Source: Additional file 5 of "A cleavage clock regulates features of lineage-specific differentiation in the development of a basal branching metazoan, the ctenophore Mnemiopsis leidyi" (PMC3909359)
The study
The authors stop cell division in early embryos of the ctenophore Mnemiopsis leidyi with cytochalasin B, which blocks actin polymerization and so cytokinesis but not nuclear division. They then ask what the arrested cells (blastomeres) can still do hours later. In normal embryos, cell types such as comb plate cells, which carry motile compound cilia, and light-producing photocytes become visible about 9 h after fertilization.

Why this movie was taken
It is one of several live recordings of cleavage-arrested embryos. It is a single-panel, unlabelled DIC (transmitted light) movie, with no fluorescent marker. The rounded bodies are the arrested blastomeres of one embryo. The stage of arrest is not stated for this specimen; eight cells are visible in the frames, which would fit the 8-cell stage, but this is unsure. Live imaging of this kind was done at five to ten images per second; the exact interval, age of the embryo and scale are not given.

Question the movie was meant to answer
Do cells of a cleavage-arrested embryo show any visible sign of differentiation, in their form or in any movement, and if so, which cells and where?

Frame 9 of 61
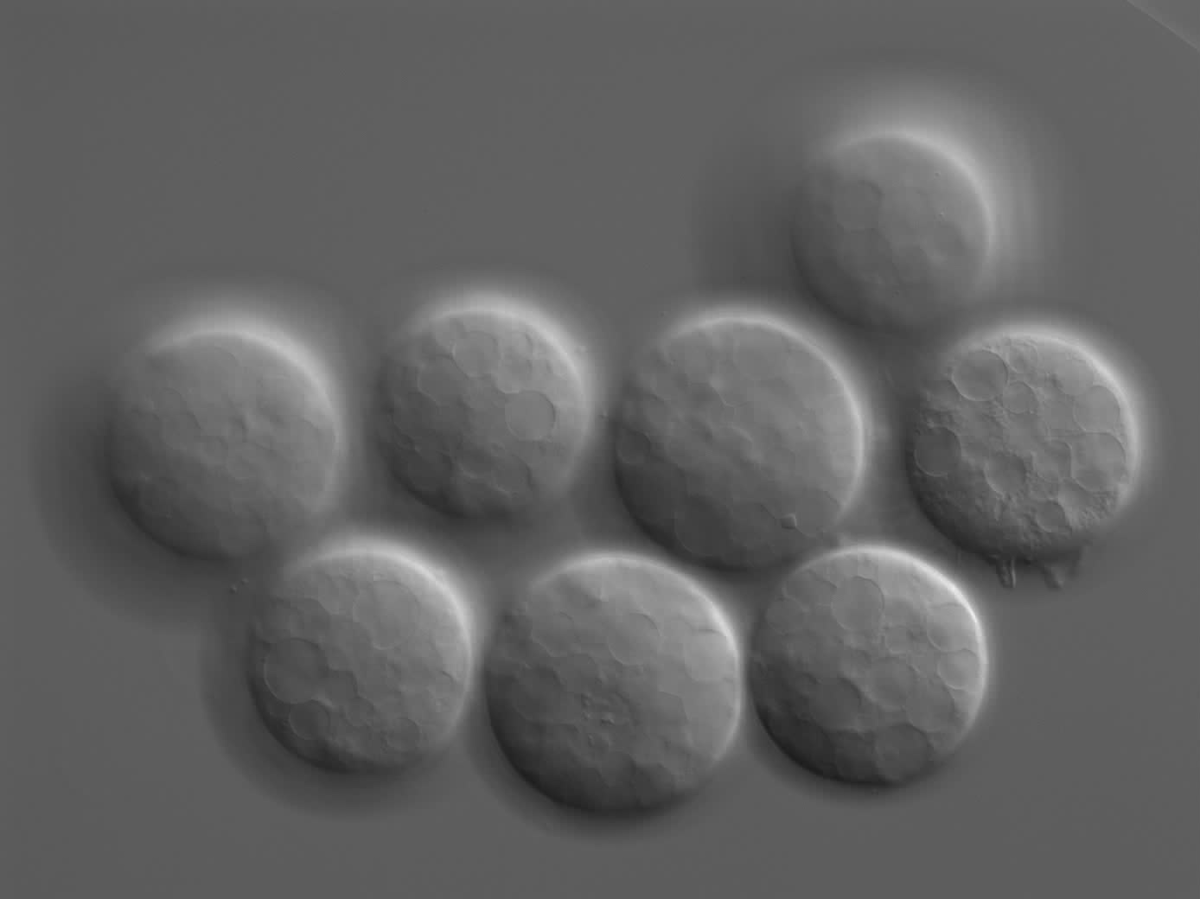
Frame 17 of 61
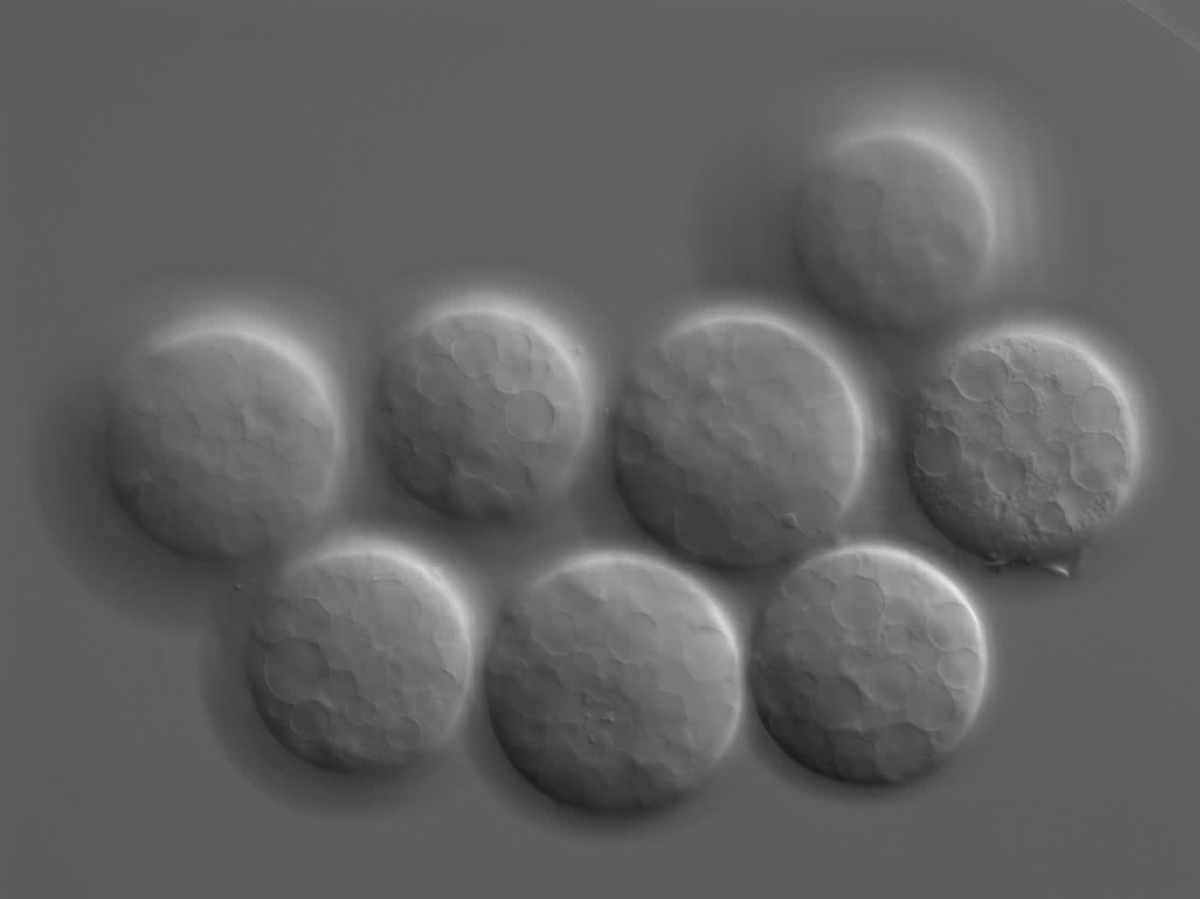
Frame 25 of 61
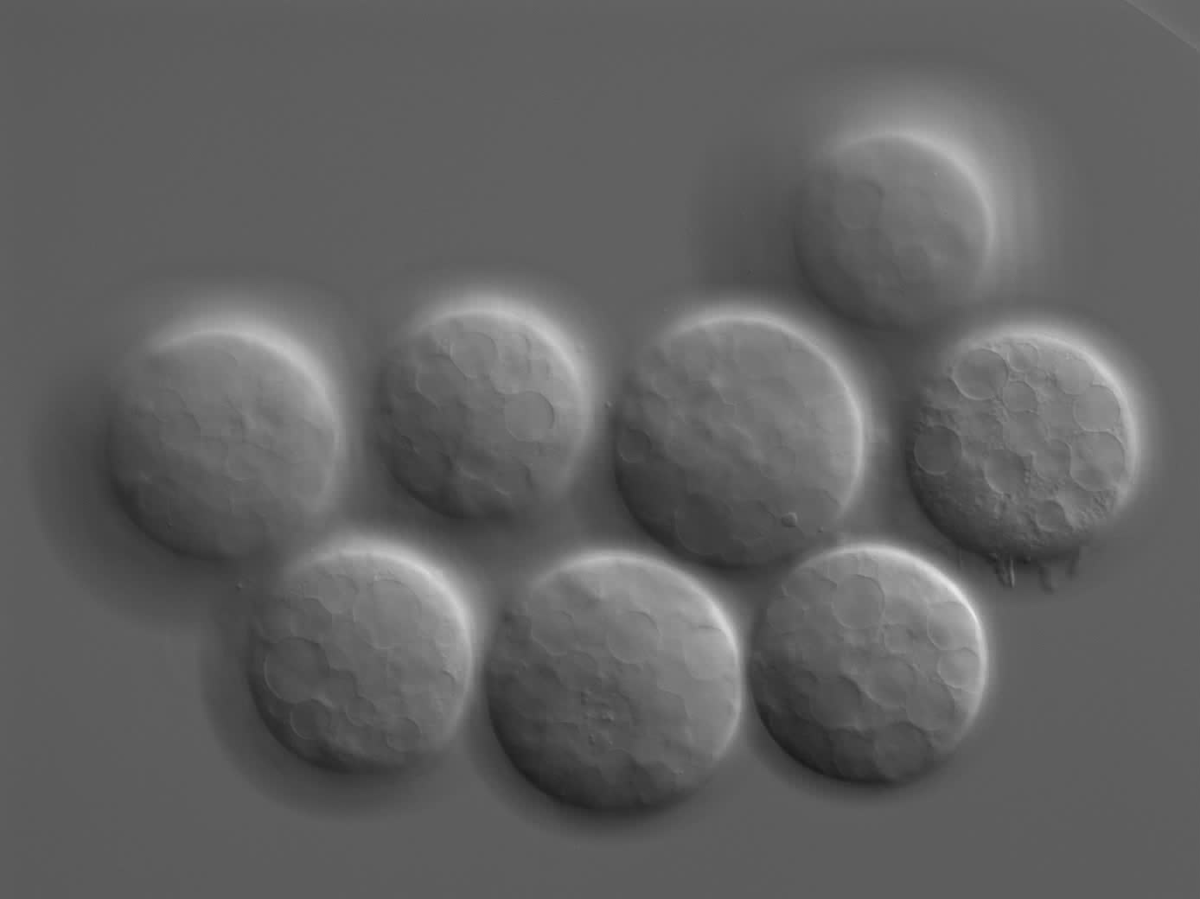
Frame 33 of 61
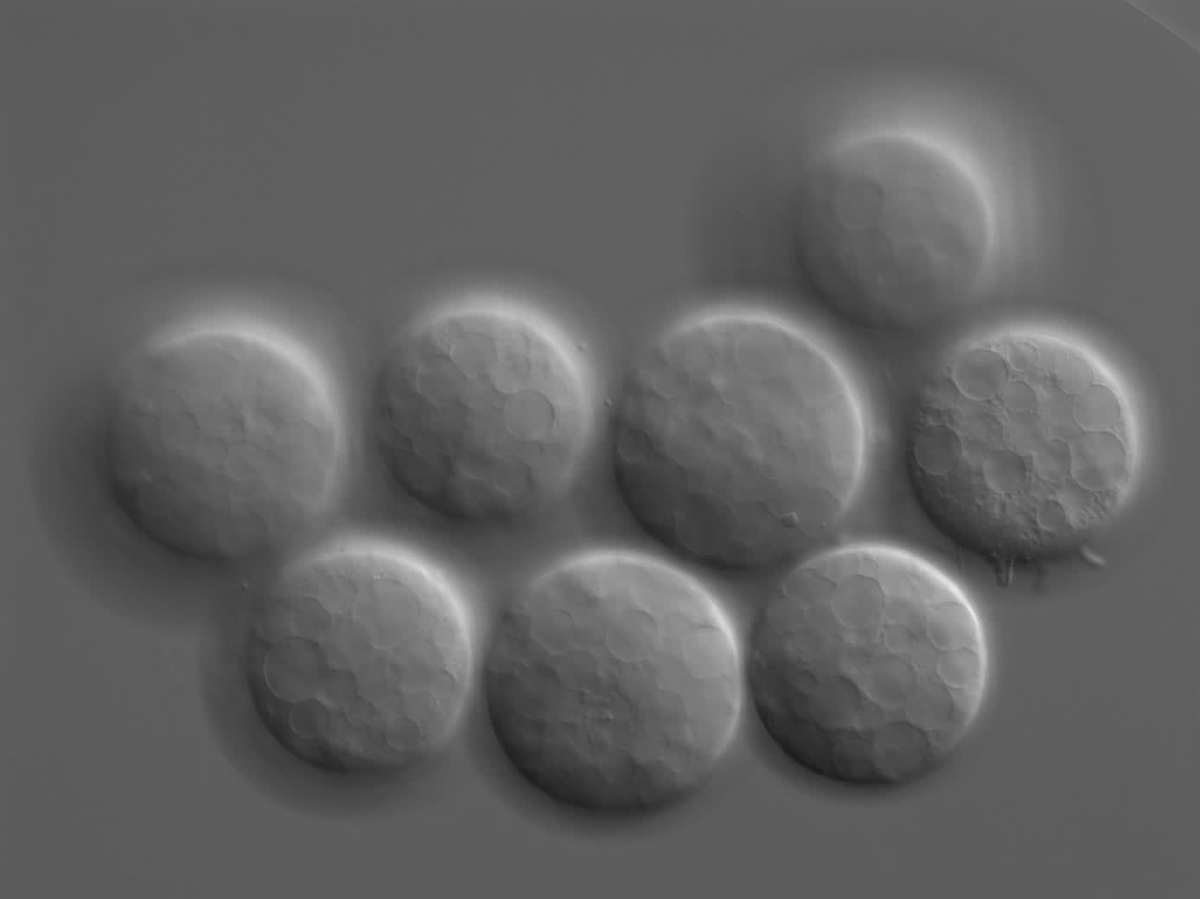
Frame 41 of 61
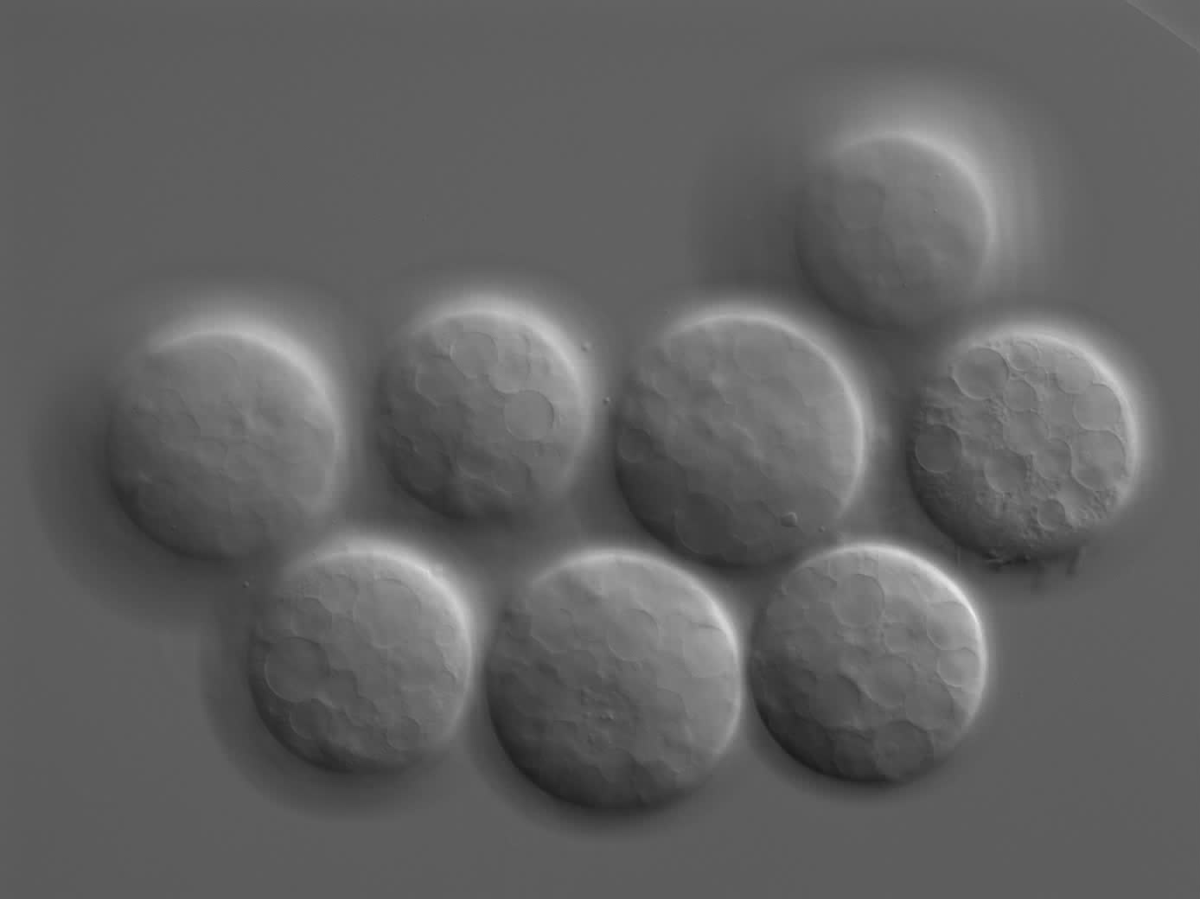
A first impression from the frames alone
Folds of the pair come at steadily shorter intervals, like a drifting but regular beat rather than an irregular one. My frame-by-frame notes place folds or strong leans of the pair at about 2, 8, 17, 24, 30, 36, 40-41, 44, 47, 50, 52, 54 and 56-57, with the next lean near 61. The gaps start at 6-9 images, shrink to 3-4 and then to 2, and widen again at the end. A truly irregular beat would not be expected to shorten so progressively. A nearly regular beat whose frequency drifts slowly relative to the camera would do so, and the lengthening after about frame 57 is what would follow if the apparent rate passed half the sampling rate and reflected back. If the images are consecutive at five to ten per second, the apparent change from about one cycle in seven images to one in two is roughly 2-4 Hz. The true frequency may have risen or fallen, since sampling hides the sign. This revises notes 5 and 6, which called the beat uneven. Slow calcium, voltage, ATP or temperature change could cause such a drift, but that is a guess.

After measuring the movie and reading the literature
Steady quickening of the cilia does not hold
In a comb jelly embryo whose cell division was blocked, one pair of beating cilia seemed to fold at steadily shorter intervals, but 9 of its 25 leaning frames had been left out, and neither the fold times nor a drifting-clock model predicted its movement better than shuffled frames.

Two tests the claim needs could not be run: high-speed film and file timestamps. The one that could, whether fold times predict posture between folds, came out against it.

The end cell carries three groups of comb-type cilia. The first reader proposed that the pair nearest the next blastomere folds at steadily shorter intervals, like a regular beat of drifting rate filmed too slowly.

The listed folds exist: in each, the bright upright cilium disappears. But of 25 leaning frames, 9 are not on the list. In frames 1 to 8 the pair alternates between upright and leaning, and frame 4 leans more than frame 47, which was counted. After frame 56 it stays leaning or folded, so the final long gap is not a slower beat.

With only the 13 deepest folds the gaps do shorten (rho -0.80, p=0.001). Admitting events down to the weakest the reader used gives 16 events and rho -0.26, p=0.18; with still weaker leans the trend vanishes. Against my reading, the deep-fold trend survives correction for threshold choice in one measure (p=0.003) and is borderline in another (p=0.053). It is absent in the other two cilia.

If the folds marked cycles, the place within each gap should predict posture. In the 44 frames between listed folds it explains 8%, the same as shuffled frames (p=0.53). Drifting oscillators with aliasing also do no better than shuffled frames (p=0.72 for the pair; 0.58 for deep folds). The fit explains 62-77% of simulated clean drift but 31-46% when phase jitters by a tenth of a cycle per frame, so a strongly jittery clock is not excluded.

Seen: real folds, omitted leans, no measurable clock in this one pair. Not seen: the true beat rate. Comb cilia of two other ctenophores reach 20-40 Hz in bursts and this study filmed at five to ten images per second, so a fast nearly regular beat and an irregular one would look alike. The 2-4 Hz change and the causes in calcium, voltage, ATP or temperature have no test here.

The same trend was sought in four other movies: 1 of 18 traces passed, on one measure only. Some show short-range structure, which I did not explain.

The source paper says beating was uncoordinated and appeared random between cilia, and my three traces are uncorrelated. Figure 5C shows this cell; Figures 5, 6 and 8 give no beat timing. Nothing new is claimed.

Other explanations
Rivals to the selection account, all concerning what the pair really does; (b) and (c) are compatible with it. (a) Regular beat with slowly drifting, aliased rate (reader), about 5%: for, deep-fold trend; against, in-between test and fits. (b) Noisy or episodic beat, about 45%: for, alternation in frames 1-8 and 50-55, mostly upright 20-29, persistence p=0.017; against, persistence not significant in the other two cilia (p=0.30, 0.16). (c) Beat much faster than the camera with small cycle variation, which looks random at this sampling, about 40%: consistent but untestable here; comb cilia reach 20-40 Hz in bursts in two other species. (d) Uneven camera timing, about 10%: shared changes would be expected in all three cilia, but they are uncorrelated (rho -0.06, -0.11, -0.04); file timestamps were not available, so not excluded. (e) True rests between strokes: upright stretches 20-23 and 25-29 could be rests or aliasing; needs high-speed film.

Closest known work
Nearest: PMC3909359 (opened), same movie, uncoordinated and random-looking beating; what it lacks is within-cilium timing, and my measurement adds only a negative. PMC10272528 (opened at passages): comb cilia of adult Pleurobrachia and Bolinopsis show bursts, inhibition and irregular episodes, made regular by high magnesium; adequate sampling, nerves present, other species. PMC9178357 (opened at passages): slow filming gives wrong mouse cilia rates; same pitfall, other tissue. PMC3973360 (opened at passages): noisy coupled flagella with phase slips in Chlamydomonas; other organism. Nothing positive is left as new.

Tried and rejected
First crops cut off the cilia, replaced in a check. Persistence had almost no power for simulated drift, so it does not bear on the drift model. Results suggesting some structure elsewhere, not pursued: middle cilium constant-rate fit p=0.035 (left p=0.44, right p=0.18); nearest-neighbour prediction p<0.001 in S4 upper tuft and S6 left comb, p=0.017 in S3 bottom, 0.026 in S7; local spectrum p=0.007 in S4 upper tuft, 0.034 in S7; persistence p=0.041 in S6 right comb. Residual drift or embryo motion may contribute; that was not separated, and short-range structure in other cilia is not interval shortening in this pair. S4 whole-record spectral peak was one cycle per movie, slow drift. Reader's phase on all frames explains 33%, slightly above the cubic fit's 29%, but it was chosen from those frames; the in-between test removes that circularity and is null. The template-hit comparison is circular too.

